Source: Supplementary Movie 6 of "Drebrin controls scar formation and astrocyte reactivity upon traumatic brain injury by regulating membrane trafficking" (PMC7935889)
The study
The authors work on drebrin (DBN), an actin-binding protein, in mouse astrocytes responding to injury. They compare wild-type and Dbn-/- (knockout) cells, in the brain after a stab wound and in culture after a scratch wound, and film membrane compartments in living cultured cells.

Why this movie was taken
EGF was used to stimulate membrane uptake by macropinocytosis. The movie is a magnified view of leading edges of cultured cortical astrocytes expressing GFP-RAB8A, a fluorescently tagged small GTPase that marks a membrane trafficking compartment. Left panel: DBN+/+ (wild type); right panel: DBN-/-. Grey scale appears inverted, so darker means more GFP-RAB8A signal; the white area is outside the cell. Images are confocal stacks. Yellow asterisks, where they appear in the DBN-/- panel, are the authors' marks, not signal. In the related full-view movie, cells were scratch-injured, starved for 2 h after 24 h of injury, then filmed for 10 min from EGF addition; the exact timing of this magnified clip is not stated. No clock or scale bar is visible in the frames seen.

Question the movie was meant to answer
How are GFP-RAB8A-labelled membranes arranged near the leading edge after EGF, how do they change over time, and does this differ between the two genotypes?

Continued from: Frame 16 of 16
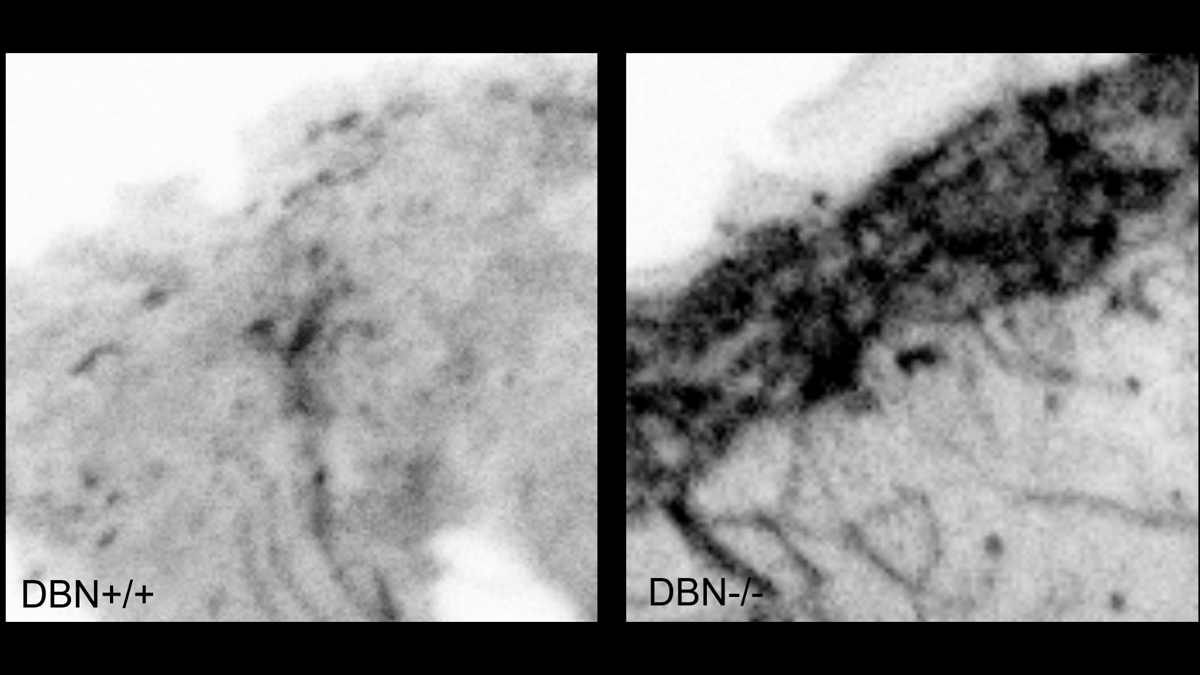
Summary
EGF drives actin-dependent ruffling and macropinocytosis, and the cell must then sort and return the engulfed membrane. RAB8A marks tubules and vesicles that probably serve this traffic; drebrin stabilises actin. Frames 2 to 16 match the full-view film, which is said to start just after EGF and last 10 min over 16 frames, so each step is about 40 s if evenly spaced. Frame 1 comes earlier and may precede EGF.

The wild-type astrocyte begins with scattered RAB8A puncta and a few marginal tubules (frame 1). The puncta line up (frame 5), and a branched tubular trunk then links margin to interior (frame 9). Its marginal arm breaks down by frame 13, leaving a beaded trunk, short tubules and puncta (frame 16).

The knockout astrocyte begins with many tubules and dense edge patches (frame 1). Its edge ruffles and the patches enlarge (frame 5), then merge into a nearly continuous band containing round lumens (frame 9). Two large RAB8A-rimmed compartments are sharp or enlarged by frames 10 to 11. One loses its outline by frame 13; the other shrinks, rounds up again by frame 15 and is indistinct at frame 16. By then the band is denser, with smaller gaps, tubules inside it and a RAB8A-poor lamella beyond.

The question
The movie answers partly. Near the wild-type edge, RAB8A stays sparse, moving from puncta to a transient tubular network and back to short pieces (frames 1, 5, 9, 13, 16). In the knockout, RAB8A builds up in a thick edge band with lumens, unstable large compartments and mostly short inward tubules. Densely labelled membrane grows from about 10% to 35% of the knockout field while the wild type stays near 2% or below. The knockout's whole-cell signal stays almost level in the full view, so redistribution explains this better than rising expression.

The knockout tubules seen here should not be read as a tubule-rich genotype. In the full view, the wild-type cell carries long tubules from the region around its nuclei toward the edge, and a companion film without EGF shows a knockout with very few tubules. The difference in arrangement is plain, but it rests on one magnified region per genotype, enlarged by different factors, without a confirmed pre-EGF frame or a fluid tracer. The movie cannot separate more uptake from more delivery or slower clearance.

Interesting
First, wild-type puncta align before a trunk appears along much the same path (frames 5 to 9), and the trunk later looks beaded (frame 13). Carriers may fuse or tubulate along a microtubule; the authors' legend also says long tubules form through smaller particles. I am moderately sure of the sequence, less of the cause. Test: co-image microtubules at faster frame rates, with and without nocodazole.

Second, the knockout confines RAB8A behind a sharp border (frame 16), perhaps because branched actin holds membrane there. In companion films of other knockout cells, the Arp2/3 inhibitor CK-666 spreads RAB8A from an edge band into long tubules, many alongside microtubules; cytochalasin D also brings out tubules, but the formin inhibitor SMIFH2 does not visibly do so. Actin disruption also promotes long RAB8 tubules in RPE cells [PMC11980590]. I am confident of the pattern, moderately of the cause in this EGF-treated cell. Test: add CK-666 after the EGF band forms, with F-actin and a fluid tracer imaged together.

Third, one diagonal knockout tubule outlasts its neighbours, shortening to a likely remnant bar (frames 1 to 13) before disappearing. Local scaffolding or anchoring might protect it. Its identity is fairly likely up to frame 9, less certain after, when it shifts and turns. Test: volumetric tracking with MICAL-L1 or EHD1 markers, and drebrin re-expression to compare tubule lifetimes.

